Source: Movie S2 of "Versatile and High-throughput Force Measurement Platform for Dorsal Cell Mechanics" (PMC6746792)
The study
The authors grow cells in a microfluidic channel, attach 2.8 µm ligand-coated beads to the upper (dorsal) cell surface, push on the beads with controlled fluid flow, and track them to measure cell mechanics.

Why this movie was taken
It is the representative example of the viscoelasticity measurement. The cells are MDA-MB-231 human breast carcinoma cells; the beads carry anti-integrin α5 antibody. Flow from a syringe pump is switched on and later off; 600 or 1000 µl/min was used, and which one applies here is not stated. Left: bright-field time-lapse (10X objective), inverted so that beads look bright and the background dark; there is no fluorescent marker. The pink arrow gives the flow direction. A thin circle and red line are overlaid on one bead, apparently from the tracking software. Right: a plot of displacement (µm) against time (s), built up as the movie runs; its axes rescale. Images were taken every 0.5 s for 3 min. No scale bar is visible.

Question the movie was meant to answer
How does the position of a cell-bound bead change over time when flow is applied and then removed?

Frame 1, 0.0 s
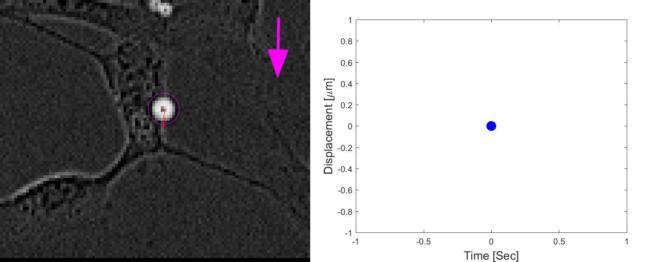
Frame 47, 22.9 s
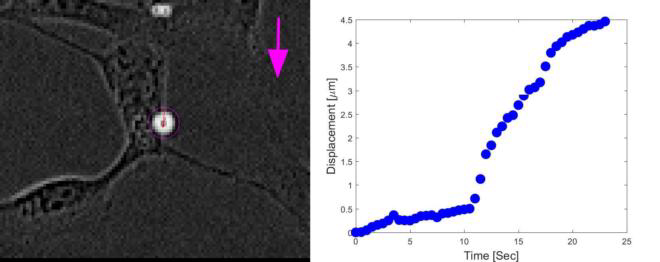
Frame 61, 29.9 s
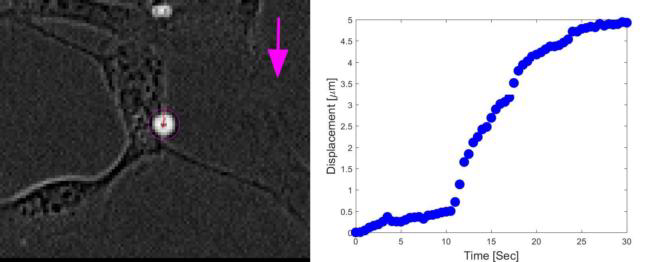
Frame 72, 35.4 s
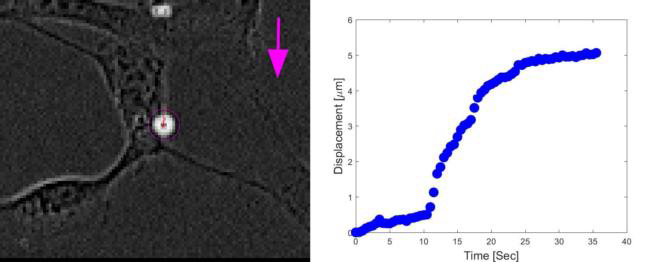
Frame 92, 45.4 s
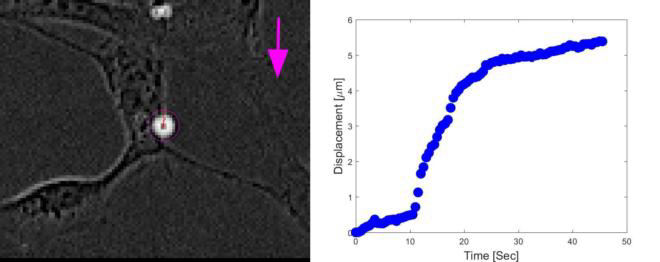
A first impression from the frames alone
The bead follows a two-dimensional loop: outward without load, inward under load, outward again during recoil. Frames: in the close-ups the bead shifts away from the cell body by roughly 0.3-0.4 µm by 10 s, loses this offset during loading, and lies slightly nearer the body than at the start from about 76 to 120 s. During recoil it moves outward, notably between 143.6 and 149.1 s, and finishes about 0.5 µm outside its starting line. It therefore does not retrace its path. The scalar plot largely hides this. Inference: drag along the channel should not drive this sideways motion directly. A directed cortical flow at the margin that load overrides, rolling around the curved flank of the cell, or an anisotropic pull from actin bundles could all produce it. The agreement between the drift before flow and the outward motion after it hints at an active component. These distances are estimates from the images.

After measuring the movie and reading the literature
Pushed bead also wanders sideways, cause unknown
One bead pushed along one cancer cell by flow also shifted sideways by about a third to half a micrometre, but the cells and the neighbouring beads shifted too and nothing in view stands still, so neither a private loop nor an active sideways force is shown.

Two limits come first. This is one bead on one cell in one load-release cycle, and nothing in the field is stationary, so the decisive control cannot be run. Neither of the two other movies can test repetition.

In the image, the bead does move sideways. It shifts outward 0.30-0.36 µm by 10 s, loses this within about 2 s of load onset, lies 0.35 µm inward at 85-100 s, moves outward during recoil to about 0.5 µm near 155-160 s, and ends at 0.34-0.36 µm. The authors' tracker ring agrees; jitter is 0.065 pixel.

Whether the bead follows its own loop depends on the reference. At matched along-flow positions of 8.5-10 pixels, the return lies about 1.5 pixels further out than the outbound path in the raw image. It stays outward after subtracting the foot, the cell body or the mean of an upstream bead pair, but disappears after subtracting the right bead of that pair. All references are imperfect: cells deform and the pair is clipped by the frame. The inward excursion does not hold throughout against the cell body.

Much of the wander is shared. The bead pair drifts outward at 28 nm/s in recoil, against 22 for the bead, and follows it during load (detrended r = 0.72, surrogate p < 0.001). Other comparisons are weaker: the right bead alone does not follow under load, the cell-body correlation is not significant, and an apparent shared focus signal is confounded by the drawn overlay. Only the abrupt loss of about 1 pixel at load onset is mostly the tracked bead's own.

The simplest account, inferred, is passive motion on a deforming cell edge, with shared drift. Rolling is unseen; Fig 2c shows beads half wrapped by membrane, which argues somewhat against free rolling. Active flow is poorly supported: the baseline is labelled 'Ramp up', known edge transport is inward, and the late drift reverses.

A small by-product: at 3 and 10 s the plotted displacement matches two-axis distance (0.485 plotted, 0.48 two-axis, 0.32 along flow at 10 s), so the early creep is partly sideways. At the later times checked, from 15 s on, the two measures differ by at most 0.04 µm.

The paper shows this bead in Fig 3 but reports only scalar displacement; no sideways coordinate was found in the parts read. The nearest work opened traces beads on moving cell surfaces with a stationary control. What remains new is a sideways time course for one bead, with its cause untested.

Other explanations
1. Mostly shared stage, focus or chamber motion, about 28%. For: shared doublet drift; subtracting the right doublet bead removes the outward return. Against: regions move in different directions, so it is not one rigid shift. My earlier focus argument is weakened: the tracked bead's central brightness is confounded by the drawn overlay during load (core vs overlay r = 0.89). Away from the overlay line, brightness still follows x under load (0.83; detrended 0.43, p = 0.07) but not in recoil (0.25). Core brightness agrees with the doublet cores under load (0.71, 0.75) but not in recoil (-0.37, 0.27).
2. Active cortical flow that load overrides, about 6%. For: the early outward drift is lost at load onset and outward drift returns on release. Against: the doublet drifts outward similarly in recoil; bead drift slows (10 nm/s at 150-160 s) and reverses (-8 nm/s at 160-180 s); published edge transport is inward; the authors label the first ~10 s 'Ramp up'. No inhibitor or actin label.
3. Anisotropic pull from actin bundles, about 6%: plausible, untested here.
Tracking noise alone is excluded (0.065 px jitter vs about 2.4 px range).

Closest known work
Nearest opened: PMC5299216 (passages): xy traces of surface beads carried by lamellipodial retrograde flow at 46 nm/s, with a glass-bound bead as stage-drift control. Same: spontaneous sideways bead motion at comparable speed. Differs: lamellipodial, poly-d-lysine beads, no load-release; it has the stationary control this movie lacks.
PMC7524734 (opened, passages): integrin beads roll, with displacement depending on the cell's long axis and stress fibres. Differs: imposed magnetic torque.
PMC3556026 (opened, passages): inward traction and retrograde transport of dorsal beads.
PMC7417586 and PMC8144563 (opened, passages): creep and relaxation of breast cancer cells; incomplete recovery discussed in the first. No sideways path in the passages read.
PMC2737638 (search abstract only). Bausch 1998 (abstract in supplement).
Left as new: only that, in this one bead, the unreported sideways coordinate has this time course.

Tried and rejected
- Central-dimming of three beads as evidence of a shared focus change: downgraded, since the overlay confounds the tracked bead's core (r = 0.89) and agreement fails in recoil.
- Raw correlations without a null: replaced by detrended values and phase-randomised surrogates; several were not significant.
- Path from averaged red overlay: too coarse. Automatic plot digitising failed; plot values were read by eye from supplied panels.
- First NCC patch tracking jumped and hit its ±5 px limit; masked fit with synthetic control used instead. The body and foot references in a check still use the NCC tracks, which agree with a check within about 0.3-0.7 px.
- Margin tracking disagreed between two overlapping bands.
- The doublet is clipped at the frame edge and re-orients, so both doublet references are imperfect.

